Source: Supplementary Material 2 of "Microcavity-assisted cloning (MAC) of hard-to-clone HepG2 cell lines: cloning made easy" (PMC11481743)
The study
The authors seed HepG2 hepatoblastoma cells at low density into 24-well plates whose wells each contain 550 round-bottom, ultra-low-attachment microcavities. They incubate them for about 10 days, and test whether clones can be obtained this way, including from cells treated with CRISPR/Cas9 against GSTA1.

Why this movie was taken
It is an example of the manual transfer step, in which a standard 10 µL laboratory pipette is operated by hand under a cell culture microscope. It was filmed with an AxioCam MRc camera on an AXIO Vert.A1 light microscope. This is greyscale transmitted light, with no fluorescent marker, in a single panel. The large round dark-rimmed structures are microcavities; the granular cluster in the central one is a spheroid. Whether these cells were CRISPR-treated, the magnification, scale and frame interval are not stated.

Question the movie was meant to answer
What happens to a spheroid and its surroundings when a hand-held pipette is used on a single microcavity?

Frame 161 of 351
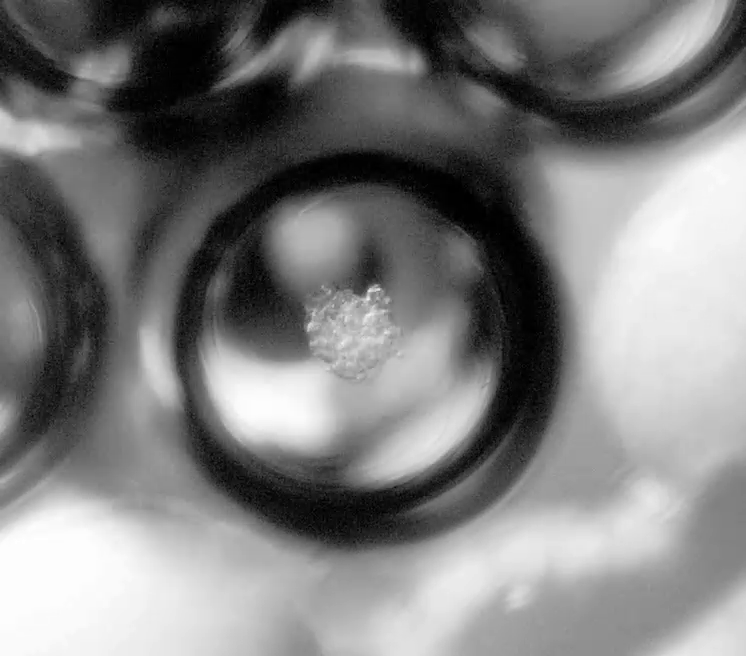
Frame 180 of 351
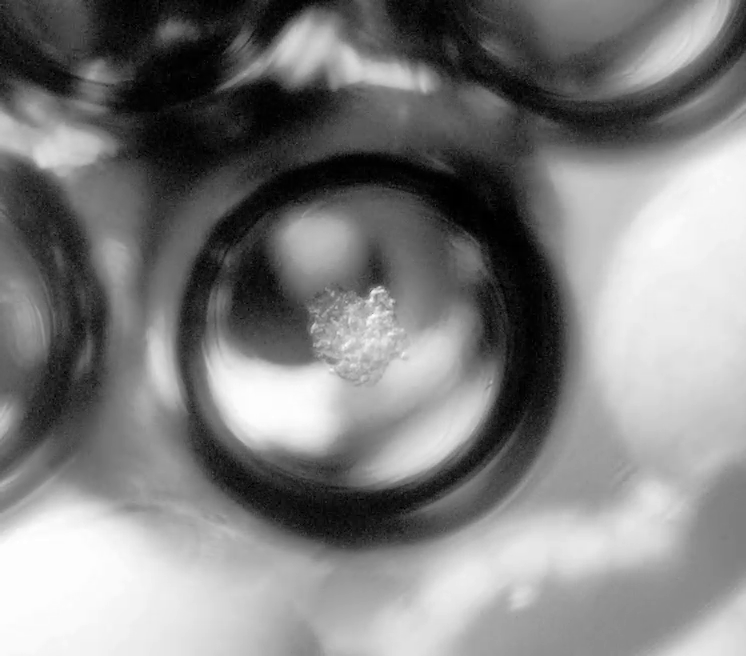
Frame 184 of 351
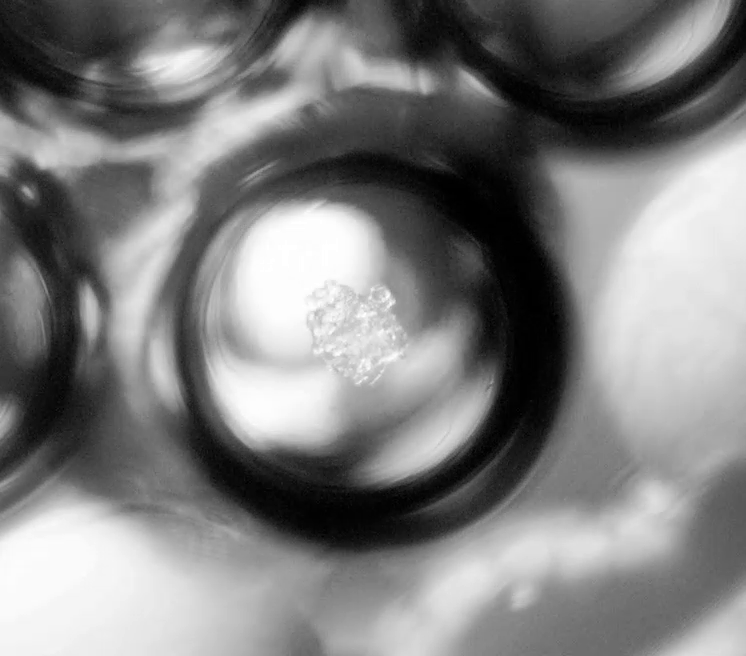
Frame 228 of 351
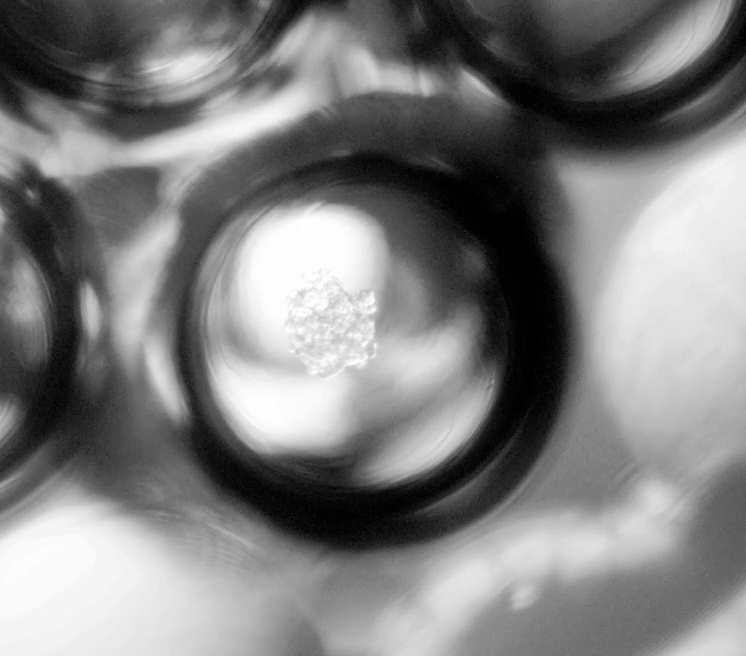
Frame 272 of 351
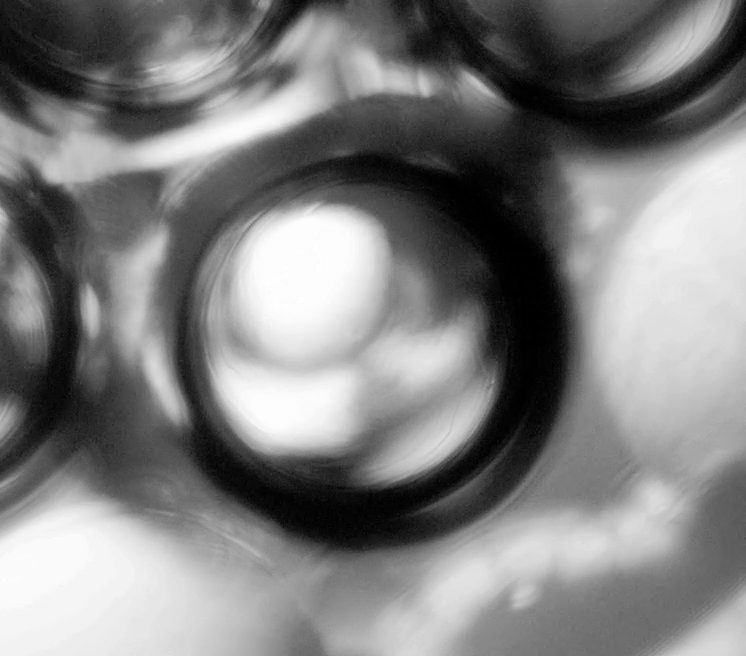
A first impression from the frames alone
Spheroid's slow drift goes with a slow shift of an out-of-focus arc that may be the pipette end. Seen: after the lighting change at 181-184, a smooth grey band curves around the notch side of the cavity just outside its rim. Between about 184 and 241 its outer edge appears to move in the direction of the spheroid's drift, by a distance of similar order (judged by eye from the contact sheets), and bright streaks beside it merge and shift. By 241-251 the arc is nearly still while the spheroid has gone further. The notes treated the light as steady and the drift as flow from an unseen source. Inference: the arc may be the blurred end or wall of the tip, or the meniscus on it, so part of the drift may come from medium dragged by a creeping hand-held tip rather than from suction.

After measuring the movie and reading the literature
Pipette shadow creeps while the spheroid drifts
In the single filmed transfer, a blurred arc that is probably the hand-held pipette tip changes shape while the cell cluster drifts, but it does not travel with the cluster or pace it, so suction is the likelier main cause, although the flow itself was never measured.

What moved the cluster cannot be tested directly here: there is no record of flow, plunger or tip height, no clamped-tip control, and only one transfer of one cluster.

A loose cluster of liver tumour cells lies at the bottom of a round cavity while a hand-held pipette is brought over it. The first reader saw a grey arc beside the cavity shift as the cluster drifted, and wondered whether a creeping tip dragged it.

The arc is probably the blurred tip: absent before the tip comes, present from frame 161, gone afterwards. It does move, by 4-15 pixels at six places between frames 184 and 250, on a plate steady to about a pixel. But it sinks at the top and spreads on both flanks. Both left edges went left with the cluster, both right edges went right, and both upper edges came down. The cluster went 57 pixels left and 19 up. So the reader's description holds for the left flank only.

Four checks speak against drag as the main cause. While the tip swept about and withdrew, the cluster stayed within 3 pixels sideways and 4 vertically of its place in 31 of 31 sampled frames, though the tip may have been higher then. Before frame 183 the right flank darkened while the cluster crept right by about 3 pixels; afterwards it went on darkening while the cluster went left. Arc speed was unrelated to cluster speed during the forward drift for 6 of 7 signals. And when the cluster finally shot out of the cavity, the edges changed by 1.2 pixels or less.

Suction fits better. At frame 183 a patch that I take to be the inside of the tip turns from dark to bright, which I read as medium entering. The drift begins eight frames later and speeds up.

Several measurements go the other way. One left edge does track cluster speed (r = 0.58), and 3 of 7 signals do once the turn at frame 250 is included. Most edges reach each fraction of their total shift before the cluster does: 4 of 6 at 10%, 6 of 6 at 75%. An accelerating cluster would give that anyway, but so would a tip that steers the inflow. At 250-260 the two left edges and the cluster turn back together. A hand working a plunger would change suction and tip position at once, so I cannot separate these, and put suction as the main cause at about 70%.

The paper's text and four figures do not mention or show this. Lifting by suction under a positioned tip is known. What is left is one small, ordinary handling observation.

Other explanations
A) Tip creep drags the medium and gives a material part of the drift: about 15%. For: concurrent; edges mostly lead; left_195 speed r = 0.58. Against: 2 of 2 right edges and 2 of 2 upper edges do not move with the drift; 6 of 7 speed signals uncoupled; coupling sign differs before and after 183; earlier larger sweeps moved the spheroid 4 px at most. 
B) Tip pose steers or strengthens the suction inflow, or hand and thumb change both at once: about 50%, overlapping with the preferred explanation. For: arc leads in normalised time; spheroid and 2 of 6 edges turn back near 250-252. Against: essentially one turning event; 4 of 6 edges do not clearly reverse. 
C) The arc changes by optics alone (liquid in the tip, meniscus) with the tip still: about 25%. For: abrupt light change at 183; top and flanks shift in different directions, as refraction could give. Against: open control patches change by only 1-4 grey levels while the edges shift by up to 15 px. 
D) Stage drift or exposure: under 3%, controls about 1 px. 
E) Rolling on the curved floor under gravity: under 5% for the outward drift; plausible for the slow 250-260 return, untested.

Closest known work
Nearest: PMC4208850 (passages opened). A micropipette on an inverted microscope lifts cells by suction; the flow is modelled and the tip is lowered from 30 to 10 µm to grab the cell. Same: suction flow from a tip above the target does the lifting. Differs: adherent single cells, motorised tip, target not tracked against tip creep. 
PMC4746594 (passages opened): robotic picking of suspended cells with 1 µm tip positioning and re-imaging because convection displaces them. Same: small flows shift loose targets. Differs: robotic, single cells. 
PMC6819412 (passages opened): loose spheroids are easily aspirated into tips. Differs: no motion measured. 
Not opened, search openings only: PMC6187867, PMC6562722, PMC3031638. 
Left as new: only a frame-by-frame comparison of tip shadow and spheroid in one hand-held transfer.

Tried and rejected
My first draft's 'all edges outward' was wrong and is withdrawn: top and upper-left edges moved inward. Texture-energy centroid rejected, since it jumps with the lighting; high-pass template tracking used for the drift (recovers a synthetic shift to 0.04 px). For the tip sweep, plain templates failed, so gradient-magnitude templates were added; they have modest NCC and no synthetic control of their own. Tracking beyond 260 not used. right_20 is disturbed at 273 by the passing spheroid. Speed correlations are short and autocorrelated, so neither lead nor lag is claimed. Six literature searches found nothing closer.

